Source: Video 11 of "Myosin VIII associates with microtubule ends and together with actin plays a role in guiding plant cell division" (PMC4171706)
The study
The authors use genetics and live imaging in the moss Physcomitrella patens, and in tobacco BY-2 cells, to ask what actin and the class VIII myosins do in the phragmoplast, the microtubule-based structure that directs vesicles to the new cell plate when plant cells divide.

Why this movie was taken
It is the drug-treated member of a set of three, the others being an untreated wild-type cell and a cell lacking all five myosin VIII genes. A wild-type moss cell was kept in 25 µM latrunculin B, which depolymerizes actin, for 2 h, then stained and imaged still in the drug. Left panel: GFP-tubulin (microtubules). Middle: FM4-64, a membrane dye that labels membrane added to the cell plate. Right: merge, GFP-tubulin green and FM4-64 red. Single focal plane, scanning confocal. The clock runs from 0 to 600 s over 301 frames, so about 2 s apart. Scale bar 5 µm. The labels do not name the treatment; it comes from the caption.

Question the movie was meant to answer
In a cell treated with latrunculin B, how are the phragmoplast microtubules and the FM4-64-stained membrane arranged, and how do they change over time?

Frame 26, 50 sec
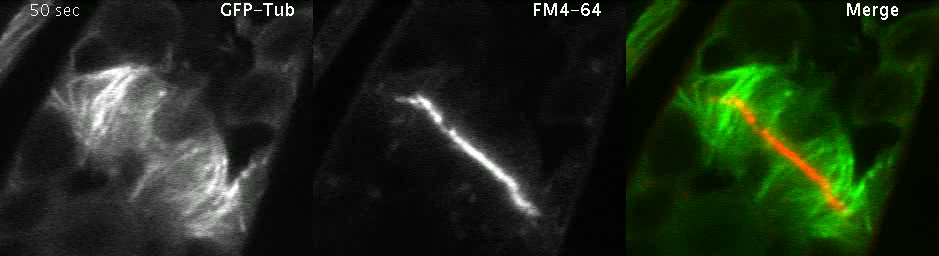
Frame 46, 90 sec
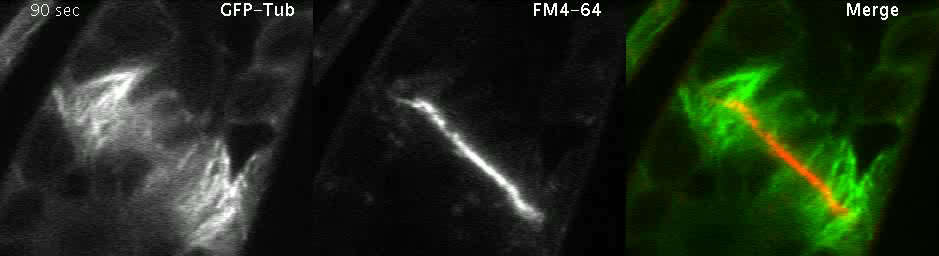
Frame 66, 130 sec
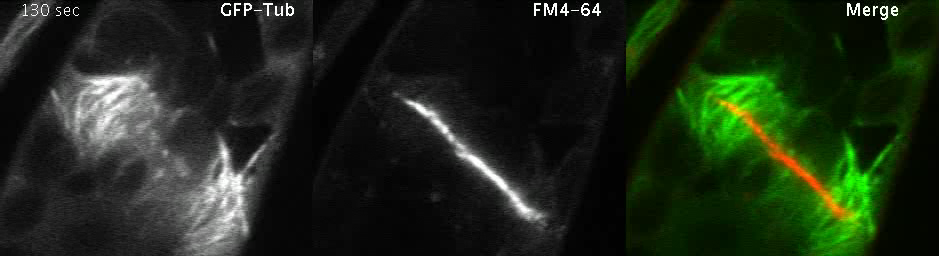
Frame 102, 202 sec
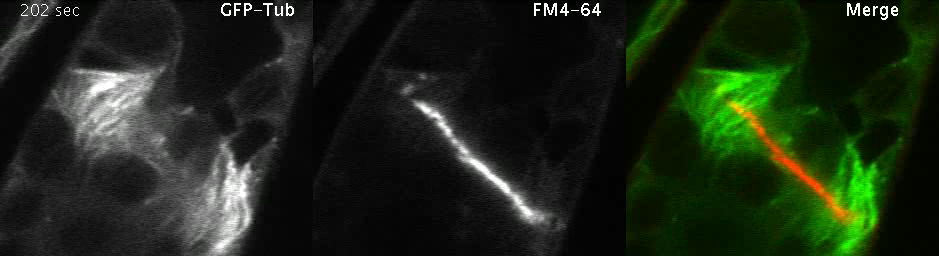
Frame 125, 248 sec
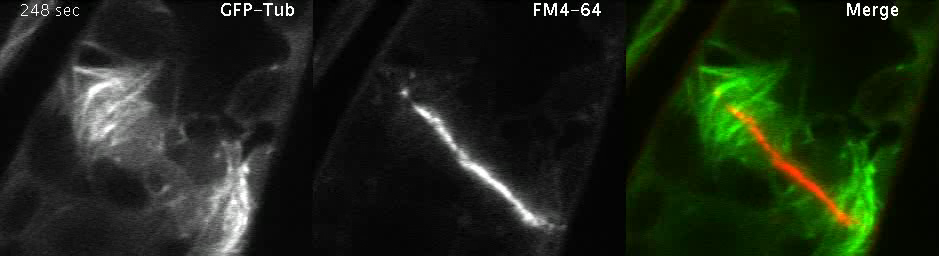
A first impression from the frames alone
The plate slides as a unit toward one cortex and straightens, then bows once its leading edge nears the wall. Seen: the bead pattern shifts together along the plate axis while the cell outline stays still. The kinked part straightens by about 116 s, and from about 274 s, as sliding slows with the leading tip almost at the wall, the plate bends. Inference: this order suggests net tension along the plate during sliding and compression after contact, as if one edge pulls the plate and then jams it against the cortex. Without actin, forces at the two edges may be unbalanced. Cytoplasmic drift or pushing by organelles could give the same motion, and one cell cannot assign the cause to the drug.

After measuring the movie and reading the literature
Unfinished dividing wall drifts sideways in drug-treated moss
In one moss cell treated with a drug that removes actin, the half-built dividing wall moved about 1.4 to 2.2 micrometres along its own length toward the nearer side of the cell and slowly flexed, but the cause is unknown and the idea that it is pulled tight and then buckles is not supported.

What is missing comes first: only one cell shows this motion, there is no z-stack, and no matched untreated cell gives a clean negative. Cause and drug effect are untested.

A plant cell divides by building a plate from the middle outward, and actin is thought to help its edges find the cortex. The first reader saw an actin-depleted moss plate slide, straighten and bow, and proposed tension followed by jamming.

The slide is real. All eight tracked features move 1.4-2.2 µm toward the right cortex while the frame and neighbouring wall stay still. Movement is fastest near 80 s and nearly over by 280 s. The left edge backs away from its own cortex, so growth at the right tip is not enough.

The tension story is weaker. Between the same two features the plate is bowed one way at 50 s (-0.27 µm), flat at 160-240 s and bowed the other way by 320 s (+0.29 µm): one flexure changing sign. In the first reader's favour, a small step at 270-290 s follows arrival of the right tip near the edge at about 180 s. Against it, the chord shortens by 0.3-0.4 µm before arrival because the rear moves farther. Tilt could also shorten the chord, and the LatB cell of Video 8 does rotate its plate in depth, so this argument is not decisive.

The other cells give limited help. In the myosin VIII null of Video 10 a fixed stretch bends to 0.80 µm by 1260 s, before its first edge arrives near 1470 s, and its shape then shifts little (0.2-0.34 µm, one dip 0.6 µm). Bowing can therefore occur without drug or contact. The wild-type midpoint in Video 9 shifts about 1 µm during early growth, and all four LatB tracks in Video 12 share a direction but scatter from 0.1 to 1.26 µm. These neither repeat nor exclude a slide.

My preferred reading, an inference at about 50%, is that an incompletely anchored plate moves with nearby cytoplasm. Some flanking windows and organelles share the motion, but others stay still or move the opposite way. Pulling on the whole phragmoplast remains possible.

The paper does not report the motion, although Figure 7C samples this cell. The nearest related results are uneven plates without actin in tobacco and moss spindles that move with cytoplasm but need actin. What remains new is one measured translocation in one cell.

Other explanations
1. Pull on the plate or whole phragmoplast by right-side microtubules at the cortex, with later jamming (about 20%). For: direction is toward the nearer cortex; bundles reach the right wall; slide decays as the gap closes; bow step follows at 270-290 s. Against: chord shortens before contact; V10 bends before contact and does not slide at contact. A pull on the whole phragmoplast without plate tension is not excluded.
2. Push from the left edge or organelles (about 15%). For: trailing-end excess and shortening fit compression. Against: no body was shown to move first; the lower dark body is on the side toward which the plate bows.
3. Tilt or changing optical section (about 15%). For: V8 tilts; neighbour correlation falls; arc and chord shorten together. Against: steady plate width and a common shift of all 8 features. If tilt caused the shortening, the chord argument against tension weakens.
4. Frame or stage drift (under 1%): walls still.
LatB as the cause cannot be assigned from 1 cell.

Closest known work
Nearest opened: PMC4171706 (source), the same cell; reports uneven membrane and slow microtubule focusing without actin. Left as new: only the measured 1.4-2.2 µm in-plane translocation and flexure, in 1 cell.
PMC2490694 (keyword passages): tobacco BY-2; actin loss gives blank regions, and actin is suggested to help early spread and flattening. No tracked lateral motion in the passages read.
PMC9072379 (keyword passages): moss TPX2-mutant spindles move with the cytoplasm and shift the later plate; latrunculin A abolishes this. Same: division apparatus moving with cytoplasm. Differs: spindle stage, actin-dependent, along the cell axis.
PMC8825336 (passages): theory of a spreading force; no sliding measured.
PMC11234383 (passages): maize; microtubule guidance and cortex contact; LatB reduces TAN1 recruitment; no sliding in the passages read.
Bellinger et al. 2023, PMC10118269, on cortical microtubules positioning the phragmoplast, would not open and could contain closer precedent.

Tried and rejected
Wall-edge detection jumped between edges on several rows. 2D tracks labelled left wall and neighbour wall slid along the wall direction and are not evidence of wall motion; the registered patch in a check is still. 2D plate tracking had along-plate ambiguity and was replaced by a check. Whole-plate curvature was confounded when the isolated left fragment joined the plate, so bowing was re-measured between two material features. Dark-vacuole and tri-edge tracks follow changing outlines. V10 1D tracks ranged from -1.2 to +1.7 µm with poor matches or tip growth and were replaced by shape registration; registration from 1020 s differs by about 0.5 µm because the kink is still forming. My first draft called V9 and V12 negative; on rechecking checks they are inconclusive. Six completed searches found no report of plate sliding; this is weak evidence because the collection is partial.

